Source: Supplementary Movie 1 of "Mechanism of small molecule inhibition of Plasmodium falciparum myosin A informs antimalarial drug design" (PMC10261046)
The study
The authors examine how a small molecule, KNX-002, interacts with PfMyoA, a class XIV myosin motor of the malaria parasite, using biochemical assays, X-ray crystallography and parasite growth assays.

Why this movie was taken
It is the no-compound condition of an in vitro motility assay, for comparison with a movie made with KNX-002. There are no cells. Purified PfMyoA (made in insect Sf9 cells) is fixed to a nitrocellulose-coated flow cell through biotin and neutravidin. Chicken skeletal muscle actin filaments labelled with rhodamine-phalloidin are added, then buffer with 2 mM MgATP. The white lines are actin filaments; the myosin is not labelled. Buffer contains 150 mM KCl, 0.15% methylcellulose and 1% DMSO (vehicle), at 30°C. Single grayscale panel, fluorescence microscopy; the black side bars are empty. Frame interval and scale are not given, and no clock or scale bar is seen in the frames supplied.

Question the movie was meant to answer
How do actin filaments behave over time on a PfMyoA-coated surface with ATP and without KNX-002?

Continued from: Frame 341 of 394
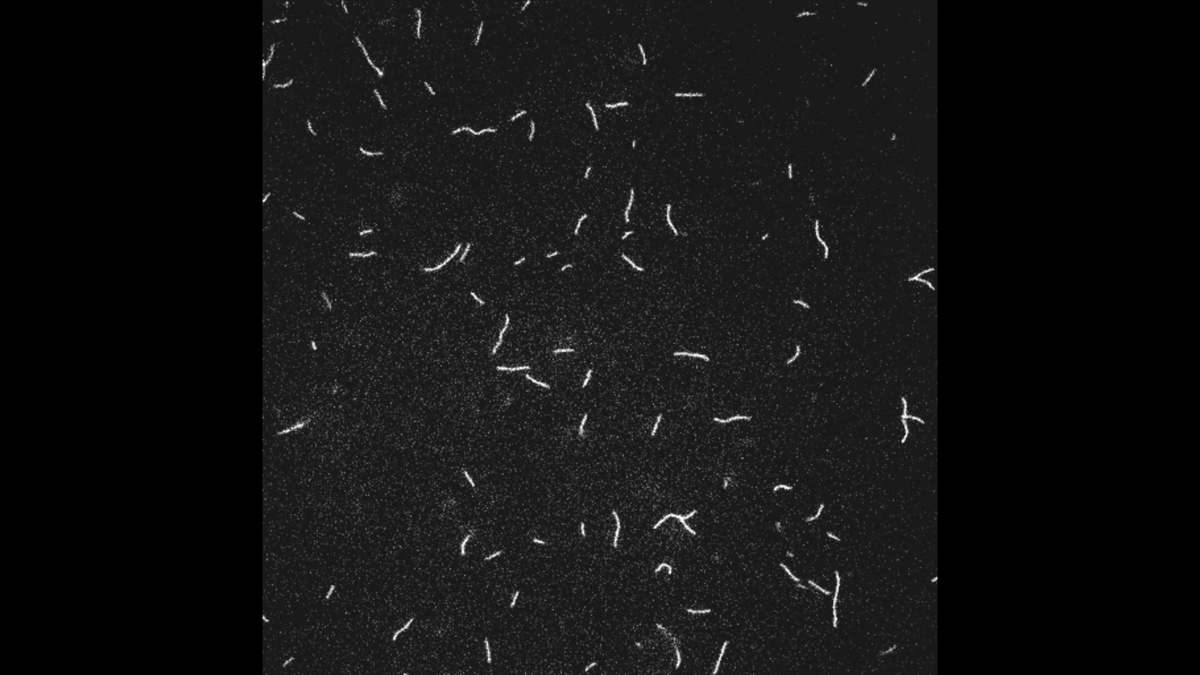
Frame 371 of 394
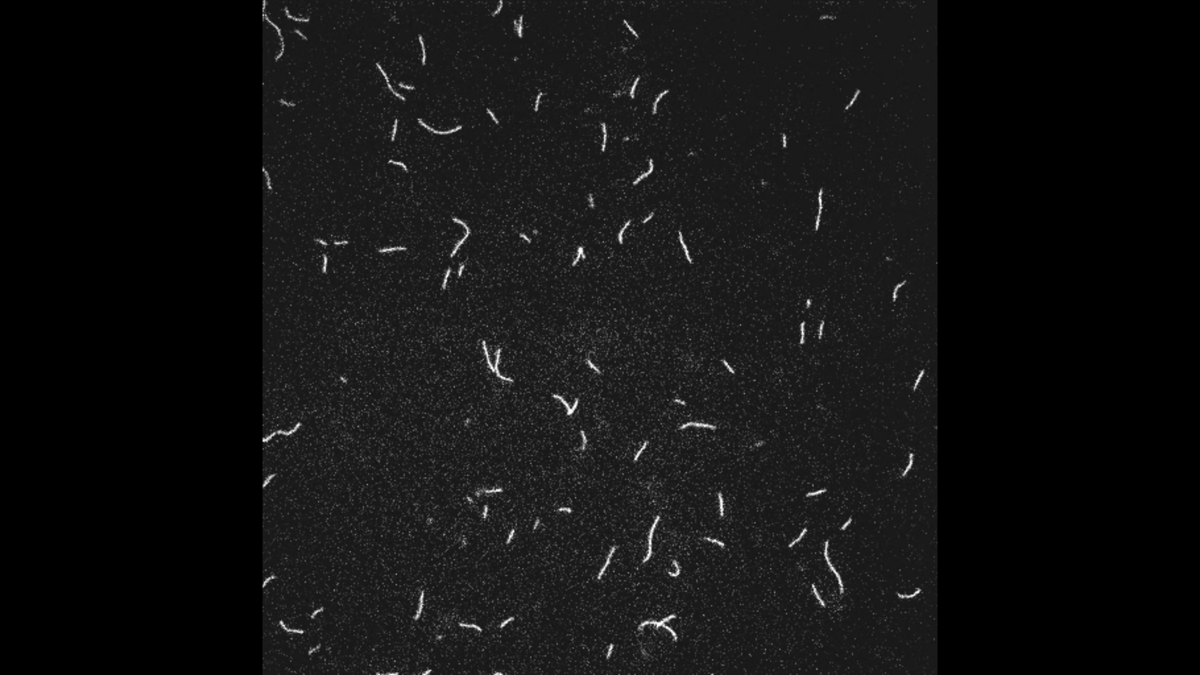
PfMyoA keeps the filaments gliding at a similar pace, and loss of hold is again reversible. Below the central tangle, a sharp filament dissolves into haze, then sharpens and continues downward, as expected if motors recapture it soon after it comes loose. The haze to its right likewise becomes a filament that glides away.

The apparently continuous filament right of centre comes apart: its rear blurs away while a short front piece carries on rightward. This favours end-to-end contact over a stable join, though a break cannot be excluded.

In the central tangle, a filament sliding down meets one moving left, and both bend at the contact until they lie partly side by side. Each front was probably deflected and then captured by new heads. The fork below centre separates in opposite directions, as does the star at far right, whose three filaments part.

The short hook swings a further 115° or so clockwise about its fixed end, so neither the pin nor the driving motors have let go.

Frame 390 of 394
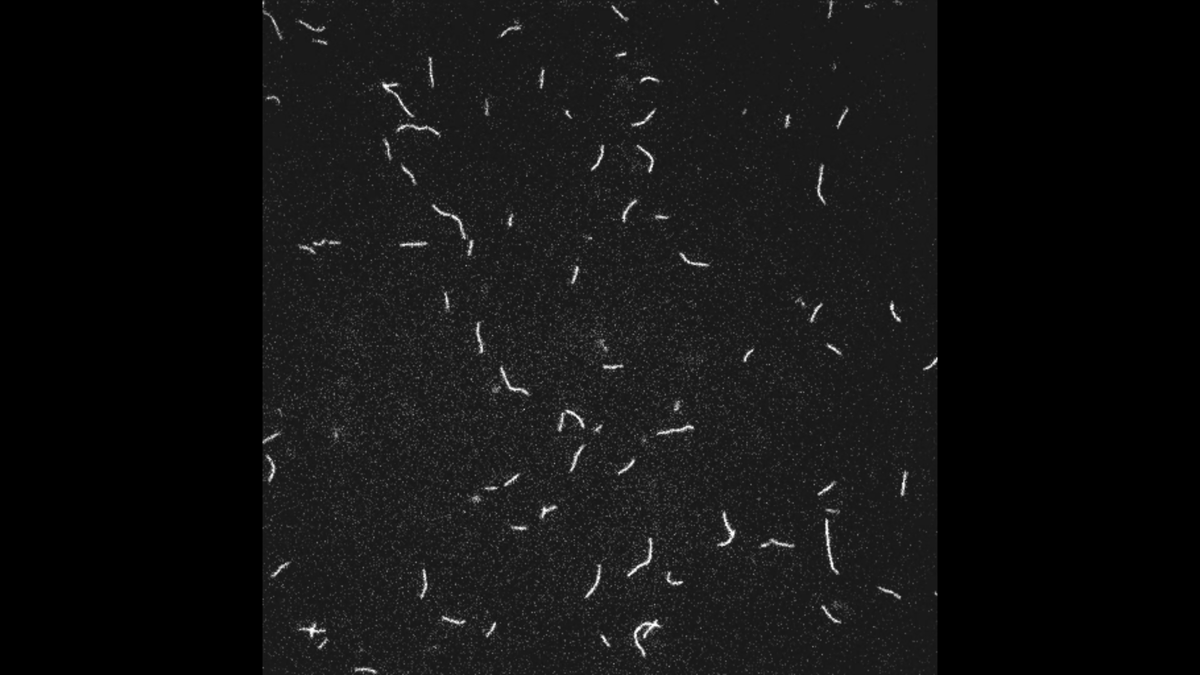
PfMyoA is still gliding filaments in all directions near the end of the run, with no obvious slowdown, so neither ATP nor motor activity appears to have failed. That steady motion is the vehicle baseline for judging KNX-002.

The V near the centre becomes a crossing, then an inverted V whose filaments appear to touch only at their rears, as expected if each is driven through the contact. Up and left of it, two filaments part in opposite directions. Farther up, a hooked filament draws its rear around and straightens, with a short one trailing it and another gliding the other way.

Free tips still set new paths: right of centre, a filament turns rightward with no neighbour at the bend. At lower right, a sideways filament meets an upright one and turns up against it, probably deflected by contact; their joined look is unresolved.

The short hook swings about 90° more clockwise, its one end still at the spot it has held since frame 1. It has made roughly three turns since it reversed, so motor drive on it persists to the end although it goes nowhere.

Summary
PfMyoA heads fixed to the surface bind actin, and ATP-powered strokes push the filaments along while the motors stay put. Times are frame numbers because no interval is given; the file repeats each recorded image three or four times, leaving 105 distinct images. At frame 1 the filaments lie held near the surface in mixed orientations. By frame 15 many have slid most of a length in different directions, and gliding continues through frame 390 with no slowdown, so neither ATP nor motor activity visibly runs out.

Rears follow fronts around bends, as expected if motors along each filament limit sideways movement. Some fronts were held while rears kept advancing, causing buckling. The zigzag folded by frame 60, sprang open by 78 and straightened by 93. Filaments that met usually slid past and parted (93, 183, 262), probably according to their own polarities, although a few joins or breaks stayed unresolved. Motor hold lapsed locally: filaments blurred to haze, and some sharpened and moved again (30, 285, 371). Sharp filaments fall from about 100 to about 80 by frame 150, then stay near that number.

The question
On PfMyoA with ATP and no KNX-002, most actin filaments glide continuously along their own axes, in all directions, from the start to frame 390. The median displacement between recorded images is about a sixth of a typical filament's length and differs by only a few percent between the start and end of the run; over nine-tenths of moving straight filaments shift along their axis. Neighbours moving oppositely exclude flow or drift, and rears tracking their fronts around bends (frames 108 and 202–221) favour motor-driven motion over diffusion. A minority stall, buckle, swivel about a pinned end or detach for a time. The movie therefore answers the question clearly in kind and shows that the pace holds, but without a time or length scale it gives no speed. It also contains no ATP-free control and does not show filament polarity. It sets the baseline; in the companion KNX-002 movie only a few faint filaments are seen, without directed motion.

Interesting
First, one short hooked filament below centre is pinned at one end throughout: that end stays at the same spot in every image while the rest swings about it. It turns a little more than once counterclockwise, reverses near frame 138, and then makes about three clockwise turns. I am confident of the pinning, and moderately confident that the leading end is held, because the filament stays bent as if pushed rather than pulled straight. In other assays, defects or inactive motors can pin an end, and in simulations motors stalling near the pin can reverse the rotation (PMC12056559). Marking one end of the filaments and adding known fractions of inactive motors would test this.

Second, filaments turn sharply with no visible neighbour (frames 202, 240 and 262). Free tips probably wander before new heads catch them, so path shape may report motor spacing. I am fairly confident of the turns, less so of the cause. Varying PfMyoA density and measuring path persistence would test it.

Third, filaments blur and then resharpen (frames 30, 285, 371), suggesting reversible loss of motor hold. Confidence is moderate, since haze could hide identity or be replaced by a new arrival, and the falling number of sharp filaments could include some bleaching. Changing salt, methylcellulose or motor density, with evanescent-field imaging and sparse two-colour actin, would test it.

